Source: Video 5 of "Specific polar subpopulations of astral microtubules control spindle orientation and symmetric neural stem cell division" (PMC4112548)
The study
The authors image dividing progenitors in the developing mouse neocortex, in living slices and fixed tissue, and use very low doses of microtubule drugs and changes in the cortical linker protein LGN to ask what controls spindle orientation.

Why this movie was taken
It is one of a set comparing solvent (DMSO) with 25 pM taxol, a microtubule stabilizer, added 2 h before imaging. It shows a representative proliferating apical progenitor (Tis21::GFP-negative) in taxol, in an organotypic coronal slice of dorsolateral telencephalon from an E14.5 Tis21::GFP mouse. Grey is DNA, labelled with the vital dye Hoechst 33342; the chromosome plate is used as a readout of spindle orientation. The GFP channel, which marks neurogenic progenitors, is not seen in this single grey panel. Plate angle is measured from metaphase to anaphase onset, relative to the apico-basal axis, which is perpendicular to the ventricular (apical) surface. One frame every 1.5 min; stated total 13.5 min; 9 frames. No clock or scale bar is visible.

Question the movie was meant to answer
How does the orientation of the chromosome plate behave over time in a proliferating apical progenitor exposed to 25 pM taxol?

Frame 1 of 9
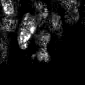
Apical progenitors are elongated epithelial cells whose nuclei migrate toward the ventricle, where the cells round up and divide. In each mitosis the spindle holds the chromosomes as a plate perpendicular to its own axis, so Hoechst-stained DNA reports spindle orientation without labelled microtubules. Astral microtubules run from the spindle poles to the cortex, where LGN, linked to NuMA and dynein in other work (PMC6525239), helps pull on them. A plate aligned with the apico-basal axis means a spindle lying parallel to the ventricle, which favours both daughters inheriting apical membrane and is typical of proliferative divisions. The experiment asks whether 25 pM taxol, probably acting on the sensitive astral microtubules while leaving the spindle working, changes how much that plate swings before anaphase.

Here the progenitor layer is a crowd of nuclei ending at a DNA-free space, probably the ventricle, below the lowest DNA. The brightest nucleus is long and smoothly outlined with bright chromatin clumps, which fits an interphase neighbour with mouse heterochromatin foci. The DNA closest to the lumen has no smooth outline: a ragged apical lobe joins a looser basal lobe through a narrow neck, and a fragment with about a twentieth of its signal lies to one side. This is probably a progenitor entering mitosis with chromosomes not yet congressed, although the basal lobe could belong to an overlapping nucleus. No compact metaphase plate is clear, so orientation cannot yet be read.

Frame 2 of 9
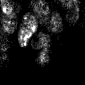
The progenitor nearest the lumen is probably in prometaphase, with its chromosomes still being gathered by the spindle. Its apical and basal lobes remain joined as one column carrying about the same total DNA signal as 1.5 min ago, which favours a single mitotic cell over two stacked nuclei.

The outlying DNA has changed. The fragment beside the apical lobe is gone, and a faint arc now loops from the basal lobe toward the bright neighbour. Chromosomes not yet on the plate could be moving in or out along spindle microtubules, but a slight change of optical plane, or the rim of another nucleus, could give the same exchange. The column's long axis lies within a few degrees of the presumed apico-basal axis. It is too ragged to stand for a plate angle.

The bright neighbour keeps a smooth outline and granular chromatin, so the bright band along its side is best read as heterochromatin in an interphase nucleus. No anaphase separation is visible.

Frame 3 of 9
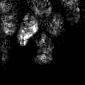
The progenitor's chromosomes are still not drawn into a tight plate. Their column is about a third broader than 1.5 min ago, with its widest and brightest part now spread sideways at the lumen-facing end, while the total DNA signal hardly changes. Existing chromosomes have therefore been rearranged, or turned relative to the optical section. The faint arc beside the basal lobe is no longer distinct; its chromosomes may have joined the mass, or the section may have shifted.

This fits prometaphase, when kinetochores are being captured and chromosomes shuttle before they line up. A forming plate seen partly face-on could look similar. The column's overall axis remains within several degrees of the presumed apico-basal axis, but the sideways-spread apical end makes any finer angle unreliable.

The bright neighbour tilts a little while keeping its smooth outline and side band, as an interphase nucleus can in a crowded epithelium. No sister chromatid separation is visible.

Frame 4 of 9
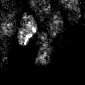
The progenitor's chromosomes are still arranging themselves. The column is slightly narrower than 1.5 min ago but is now an open mesh with dark holes in its lumen-facing half, and that end leans toward the bright neighbour. Chromosomes looped around spindle microtubules, or a plate turned partly toward the viewer, would both give such holes, and Hoechst alone cannot separate them.

The lean is local. The apical half is skewed by roughly twenty degrees, but the whole column lies within about six degrees of the presumed apico-basal axis. The skew therefore more likely reflects uneven congression at one end than rotation of the whole spindle. This is the kind of moment at which a plate angle should not yet be scored; related work in this tissue starts measuring only after all chromosomes have formed a tight plate (PMC5110243).

The bright band in the neighbour has broken into two masses inside an unchanged smooth outline, consistent with separate heterochromatin foci. No anaphase is visible.

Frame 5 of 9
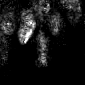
The progenitor now shows a compact metaphase plate, the first form from which spindle orientation can be read. Its DNA has narrowed by about a third within 1.5 min while keeping its length, turning the open mesh into a slender bar seen edge-on. Chromosomes completing congression would do this; so would a plate turning about the apico-basal axis until its edge faces the viewer. A small wisp beside the lumen-facing end may be a chromosome or arm not fully aligned.

The plate lies about three degrees from the presumed apico-basal axis, so the spindle is nearly parallel to the ventricle. Compared with the ragged column before, the axis differs by only seven to nine degrees, and in the opposite sense, which is close to the uncertainty of the looser shape. No large in-plane swing has occurred. Roughly balanced astral pulls on the two poles could hold the spindle this way, but one cell cannot assign that to taxol.

Sister chromatids have not visibly parted.

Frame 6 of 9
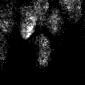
The progenitor holds its plate close to the presumed apico-basal axis: the long axis has changed by only three to four degrees in 1.5 min, so the spindle is not swinging widely in the plane of view.

The plate itself has become about a third broader and looser in texture, with little change in length or total DNA signal. It may have turned slightly about the apico-basal axis and shows some of its face, or the sister sets may be starting to loosen apart below what this image resolves. Across its width the DNA still forms one peak with no clear gap, so anaphase is not visible.

The lumen-facing tip of the bright interphase neighbour has retreated basally by about a seventh of the plate's length. The neighbour on the other side moves less, and the plate's own apical end does not retreat, so whole-field drift does not explain it. The nucleus may be migrating basally, or may be displaced by the rounded mitotic cell; nothing here separates these.

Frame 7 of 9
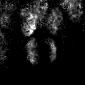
The mitotic progenitor has entered anaphase: its single plate has become two roughly parallel bars, their centres parted sideways by nearly nine-tenths of a bar's length. The bars flank the former plate on both sides and are already somewhat shorter than it was.

Within this 1.5 min interval, separase presumably cut the cohesin holding sister chromatids together, and kinetochore microtubule shortening plus spindle elongation probably drew the sets apart. The spindle therefore still segregates chromosomes in 25 pM taxol.

Just before onset the plate lay close to the presumed apico-basal axis, and the line joining the two sets is now only about four degrees from parallel to the presumed ventricular surface. This favours apical membrane inheritance by both daughters, though cleavage is not visible. One set carries only about three-fifths of the other's DNA signal. Sister sets should be equal, so part of it probably lies outside the optical section, and the spindle may be tipped in depth, which this view cannot measure.

The bright neighbour's apical tip has moved slightly further basally.

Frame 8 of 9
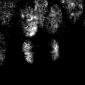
The dividing progenitor is carrying anaphase further: its two chromatid sets have moved apart on both sides, widening their centre-to-centre distance by just under a third. This is well under the distance gained in the previous interval, so the fast phase is probably over. Kinetochore microtubules shortening toward the poles, antiparallel midzone microtubules sliding, and astral pulling at the cortex could all contribute, but Hoechst cannot separate them.

Each set is also somewhat shorter and brighter, as expected if chromosomes compact and gather toward a pole, although focus may add to this. Faint spurs point inward from both sets, probably trailing chromosome arms, and no clear DNA bridge joins them.

One set has slanted by about ten degrees while the other stays nearly upright, so the sets are no longer parallel to each other. The line joining them is nevertheless still only about five degrees from the presumed ventricular surface, so the spindle axis has held. One chromatid mass can therefore tilt without the whole spindle turning. The bright neighbour stays granular and undivided, supporting its interphase identity.

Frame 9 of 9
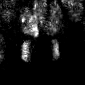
The progenitor is finishing chromosome segregation: its two chromatid sets have parted by only about another tenth, far less than in either previous interval, so anaphase movement is slowing. This fits kinetochore microtubules already largely shortened, with spindle elongation probably supplying the remaining separation.

Most of the gain is on one side, where the set swung its lumen-facing end outward. That set has lost its slant and become a straight, even bar, and the inward spurs on both sets have largely gone, as expected if trailing arms have been drawn in. Some of this could be a change of focal plane. No DNA bridge or lagging chromosome is evident.

Both sets lie nearly along the presumed apico-basal axis at matching heights, so the spindle has stayed roughly parallel to the ventricle from anaphase onset. This fits the planar division typical of proliferating progenitors, but cleavage and daughter fate are not visible. One cell without its DMSO counterpart cannot show that taxol steadied the plate.

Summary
Cortical progenitors divide at the ventricle, where the spindle holds condensed chromosomes as a plate perpendicular to its axis. Astral microtubules can pull the spindle from the cortex, with LGN implicated in anchoring that pull, so Hoechst-stained DNA reports orientation indirectly. The dividing cell is the one nearest the lumen; the brighter nucleus beside it is an undivided, probably interphase neighbour.

From 0 to 4.5 min the progenitor's DNA was a ragged, changing column, as in prometaphase. By 6 min it had narrowed by about a third into a slender edge-on plate, which broadened again at 7.5 min. Between 7.5 and 9 min it split into two parallel chromatid sets. They separated further by just under a third at 10.5 min and another tenth by 12 min, becoming shorter and brighter without an evident DNA bridge. The spindle therefore still segregates chromosomes in 25 pM taxol. Its axis lies nearly parallel to the presumed ventricle, as in planar proliferative division, but cytokinesis and daughter fate are not shown.

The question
The plate stays close to the apico-basal axis. Taking that axis as perpendicular to the presumed ventricle, the DNA's long axis remains within about six degrees of it in every frame before anaphase, with small reversals of direction. The looser shapes up to 4.5 min carry several degrees of uncertainty and may precede metaphase. The compact plate at 6 and 7.5 min changes by only three to four degrees, and the line joining the chromatid sets stays three to five degrees from parallel to the ventricle. So no large in-plane swing occurs, but the clear metaphase record is only two frames long.

This one cell does not show that taxol is the reason. In the matching DMSO movie (Video 4), the proliferating progenitor's plate also stays within about five degrees over its last four pre-anaphase frames. In a neurogenic progenitor in the same taxol dose (Video 7), the plate swings about thirty degrees in 1.5 min and partly back, so this dose does not stop rotation in every cell. The effect has to be judged from many cells.

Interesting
1. The DNA column is broad at 3 min, narrow at 6 min and broader at 7.5 min while its long axis barely turns. Chromosomes may have finished congressing, then loosened just before anaphase, or the plate may have rotated about the apico-basal axis. Rotation in depth is plausible because in Video 7 an edge-on plate becomes a round, apparently face-on disc one frame before anaphase is seen. Confidence is low; fast z-stacks with labelled centrosomes and kinetochores would separate these.

2. One chromatid set carries only about three-fifths of the other's DNA signal throughout anaphase, whereas the two sets in Video 4 are nearly equal. Unequal segregation is unlikely without lagging DNA; more probably one end of the spindle lies partly outside the optical section. Then the division is less planar than this view suggests. Confidence is moderate; a z-stack would settle it.

3. The bright neighbour's lumen-facing tip retreats basally by about a quarter of a plate length between 6 and 9 min, more than half of it before anaphase is visible. A chromatid set then occupies the space just apical to it. Pushing by separating chromatids therefore cannot explain the whole movement; basal nuclear migration or pressure from the rounded cell remain possible. Confidence is moderate for the movement, low for the cause. Membrane labelling and blocking anaphase onset would test this.

4. A fragment with about a twentieth of the column's DNA signal lies beside it at 0 min and is gone at 1.5 min, when a faint arc appears at the basal lobe. Both could be late-congressing chromosomes. The DMSO cell also has a curved arm at the plate's apical end that folds in over its first three frames, so outlying DNA is not evidence of a taxol defect. Confidence is low; kinetochore imaging in both conditions would test it.

